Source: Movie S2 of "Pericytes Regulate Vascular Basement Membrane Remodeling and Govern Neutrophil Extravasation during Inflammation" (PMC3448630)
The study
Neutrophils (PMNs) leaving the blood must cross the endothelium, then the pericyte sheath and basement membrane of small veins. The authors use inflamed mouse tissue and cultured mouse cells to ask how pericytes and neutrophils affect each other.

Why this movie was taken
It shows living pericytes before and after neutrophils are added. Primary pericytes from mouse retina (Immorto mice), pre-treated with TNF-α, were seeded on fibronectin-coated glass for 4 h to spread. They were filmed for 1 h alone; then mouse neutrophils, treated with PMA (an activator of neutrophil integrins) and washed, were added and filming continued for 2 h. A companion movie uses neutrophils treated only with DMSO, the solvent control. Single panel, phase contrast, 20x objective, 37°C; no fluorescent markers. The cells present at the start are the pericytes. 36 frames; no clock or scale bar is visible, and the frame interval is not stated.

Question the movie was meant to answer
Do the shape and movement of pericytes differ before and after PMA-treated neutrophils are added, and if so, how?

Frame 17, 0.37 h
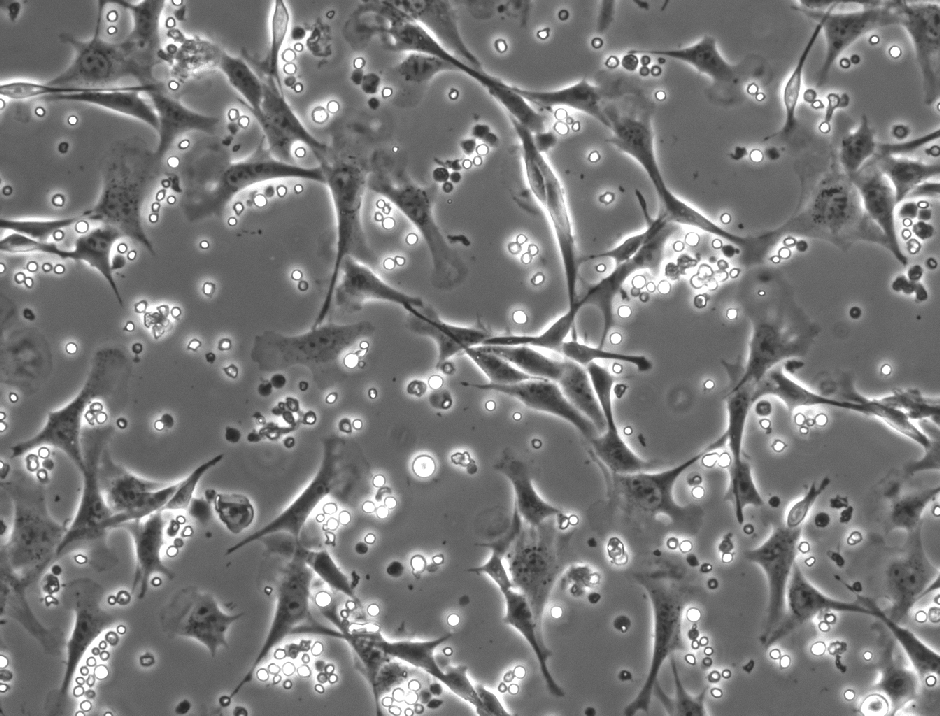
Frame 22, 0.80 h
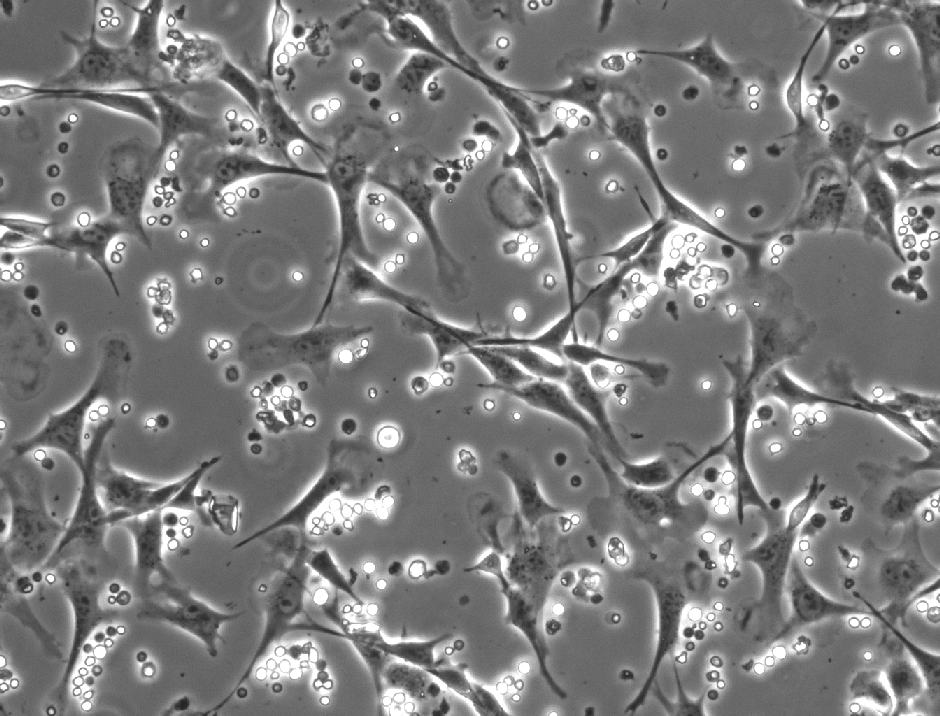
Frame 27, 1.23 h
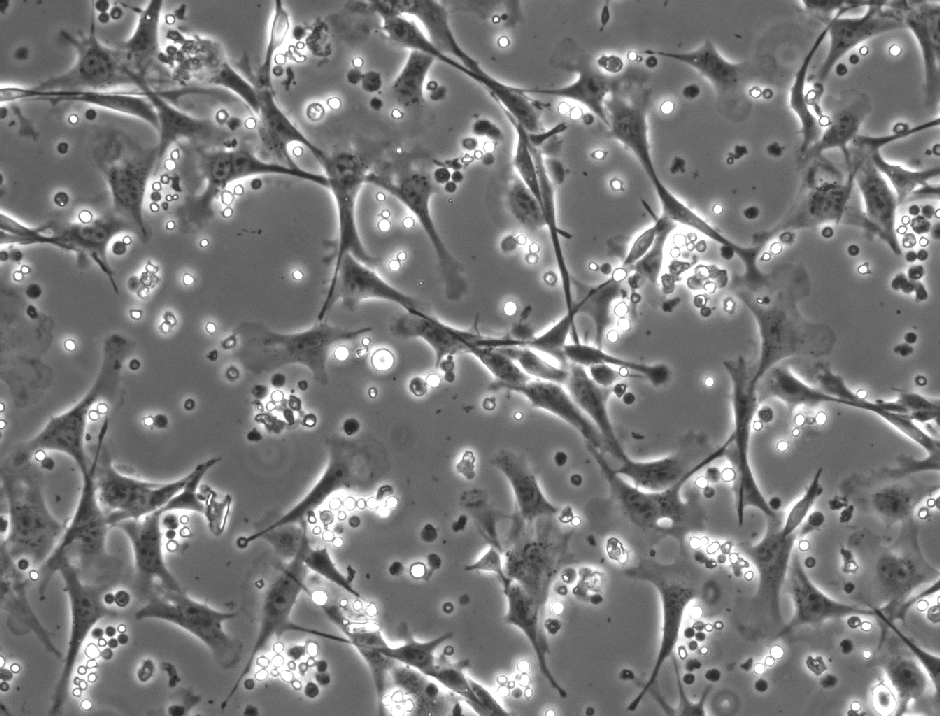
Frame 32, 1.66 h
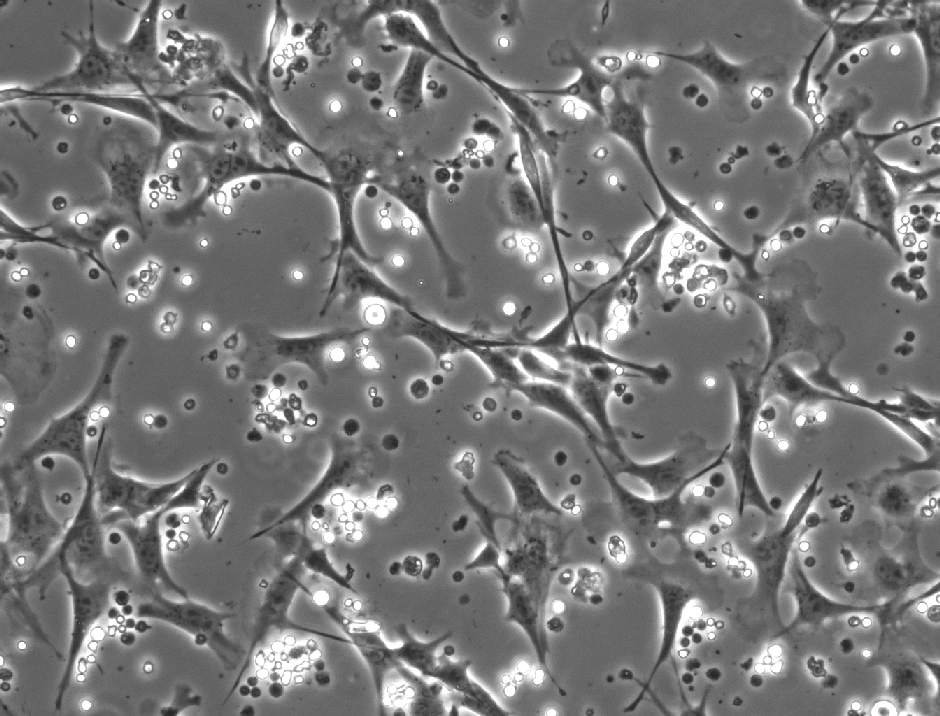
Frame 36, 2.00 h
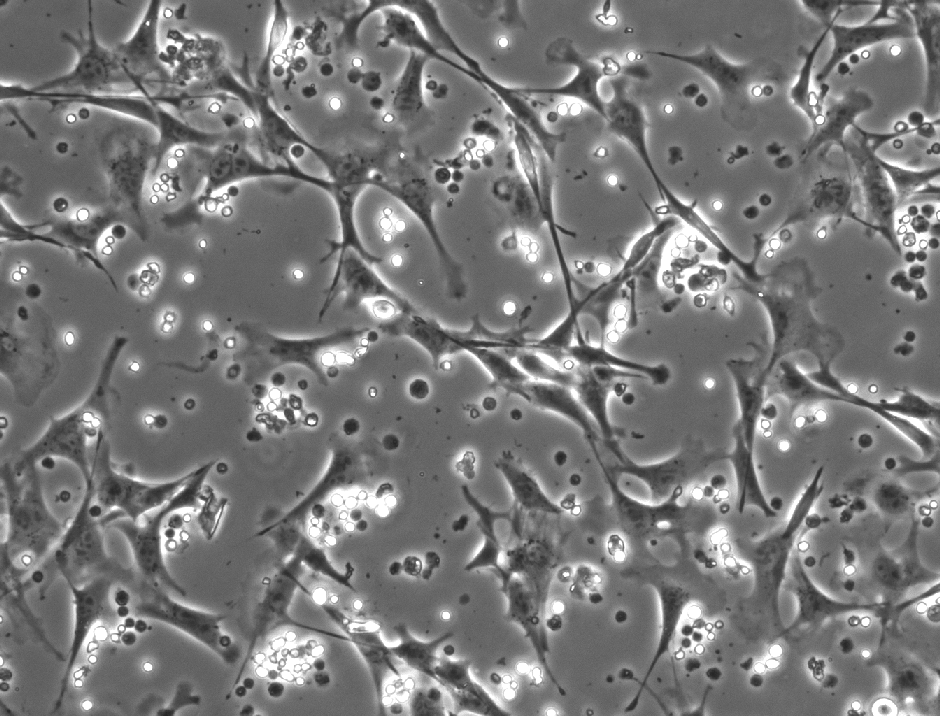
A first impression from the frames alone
Pericytes show a delayed burst of edge protrusion after PMA-treated neutrophils arrive, which fades while many neutrophils remain. Seen in frames: narrow or spiky edges open into thin fans on many cells. Newly covered area per quarter hour rises from about 12% of pericyte area to 20-23% (0.03-0.80 h), then falls to about 12% and finally about 8% (earlier notes). The DMSO companion shows no rise. Inference: a rise and fall with neutrophils still present fits a short-lived soluble signal, carried-over PMA, receptor desensitisation or loss of neutrophil viability better than steady relaxation by contact. PMA is known to activate PKC and can itself provoke ruffling in many cell types, so leakage from the neutrophils is a serious alternative.

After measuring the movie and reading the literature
Pericytes spread quickly, then slow down
In one filmed field, most pericyte groups pushed out thin sheets soon after PMA-treated neutrophils landed and then slowed, keeping most of the ground gained; cells with control neutrophils did not speed up but slowed by a similar factor.

What cannot be tested comes first: there is one PMA field and one DMSO field, and no medium-only, PMA-alone or re-addition movie. The cause of the rise and of the fall is therefore untested here.

What is seen is a real rise. With neutrophils and halos masked, edge advance increases in 31 of 42 pericyte territories after PMA-treated neutrophils arrive, against 13 of 33 with DMSO neutrophils. Pooled, newly covered area goes from 3.4% to 8.9% of visible area per three frames, then to 4.5% and 2.6%. Eleven of the 42 do not rise, and only 19 of 42 show both a clear rise and a halving, against 5 of 33 controls.

Two parts of the reading fail. The rise is prompt: spikes open into sheets one to two frames after neutrophils appear. And the fall is not special to PMA: the median early-to-late ratio is 2.91 with PMA and 3.07 with DMSO. Pooled area gives a milder contrast, with the PMA/DMSO ratio dropping from about 3.6 to 2.4, so a small PMA-specific decline remains possible.

Most gained area stays, 70% overall and more than half in 20 of 22 territories, though DMSO cells keep 71% of a much smaller gain. Some PMA fans do narrow.

My inference is a quick move toward a maintained relaxed shape, with a slowing common to both movies. Figures from the paper fit this: impedance falls by about an hour and stays flat, RhoA activity is lowered, and the effect on later neutrophil passage outlasts a wash. Impedance was measured in confluent layers, and MnCl2-activated neutrophils give a slower, continuing fall, so this is support, not proof.

PMA leakage is a fair worry that the authors raised. PMA alone mimics the response, and advance in the movie is not greater beside neutrophils, which does not favour simple local contact, although halos confound it. Against leakage, pericytes under the coverslip or in conditioned medium did not respond, and neutrophils activated without PMA also work. Dark round cells accumulate, but in DMSO as well.

The nearest paper is the source itself, which reports the lamellipodia and motility and plots impedance. I found no time course of edge advance there or in ten searches. What is left as new is a small kinetic detail from one field.

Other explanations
1. PMA carried over or leaking (about 15% as main driver of the rise). For: paper says PMA above 1 ng/ml gives the same phenotype; near-synchronous onset; in PMA, advance is not higher beside neutrophils (0.89, 0.93, 1.28, 1.40 px per edge px at 0-15, 15-25, 25-40, 40-60 px; then 0.12 beyond 60 px on only 547 edge px). This goes against a simple local-contact reading, but halos hide edges near neutrophils. Against: Fig S3 under-coverslip and conditioned-medium pericytes unaffected; MnCl2-, CXCL1-, transmigrated and peritoneal neutrophils work without PMA.
2. Loss of neutrophil activity or viability (about 10%). For: round dark discs rise from 10-19 (frames 9-16) to about 40. Against: they rise in DMSO too (about 12 to 28); a crude count that does not show death.
3. Short-lived signal or receptor desensitisation (about 10%). Conditioned medium was collected at 1 h, near the end of the burst. Against: same proportional fall in DMSO; impedance does not recover.
4. Imaging artefact explains the rise (under 5%): masks and thresholds do not remove it and DMSO, with more neutrophils, lacks it.

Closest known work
Nearest: PMC3448630, the source (opened). Same: lamellipodia with PMA- but not DMSO-neutrophils, PMA-leak controls, impedance time course. Left as new: only the edge-advance time course in this one field, i.e. prompt rise, then a fall that is proportionally the same with DMSO neutrophils.
PMC6530229 (opened, passages): review; repeats contact-induced relaxation through RhoA/ROCK and notes that Proebstl et al. found gap enlargement independent of neutrophils; no kinetics in the passages read.
PMC3608600 (opened, word search only, no match): human neutrophils crossing pericyte layers; not a test of this.
PMC3978357 (opened, word search only, no match; abstract): phorbol ester TPA moves PKC to the HeLa membrane within 10 min; shows speed only.
PMC9672103 (not opened, abstract only): neutrophils breaching the pericyte layer in vivo.

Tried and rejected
Texture segmentation and median-based background filled empty background in the DMSO movie; mode-based background left shading patches, so components without truly dark cell body were removed. Distance-to-neutrophil test: PMA rises with distance, DMSO falls (0.64 to 0.18); confounded by halos and not used to decide contact versus soluble. Bright-spot counts include pericyte halos (about 270 PMA, 200 DMSO before any neutrophil), so they are not neutrophil numbers. My earlier claim that 70% retention marks a PMA-specific lasting change was narrowed: DMSO retention is 71%.

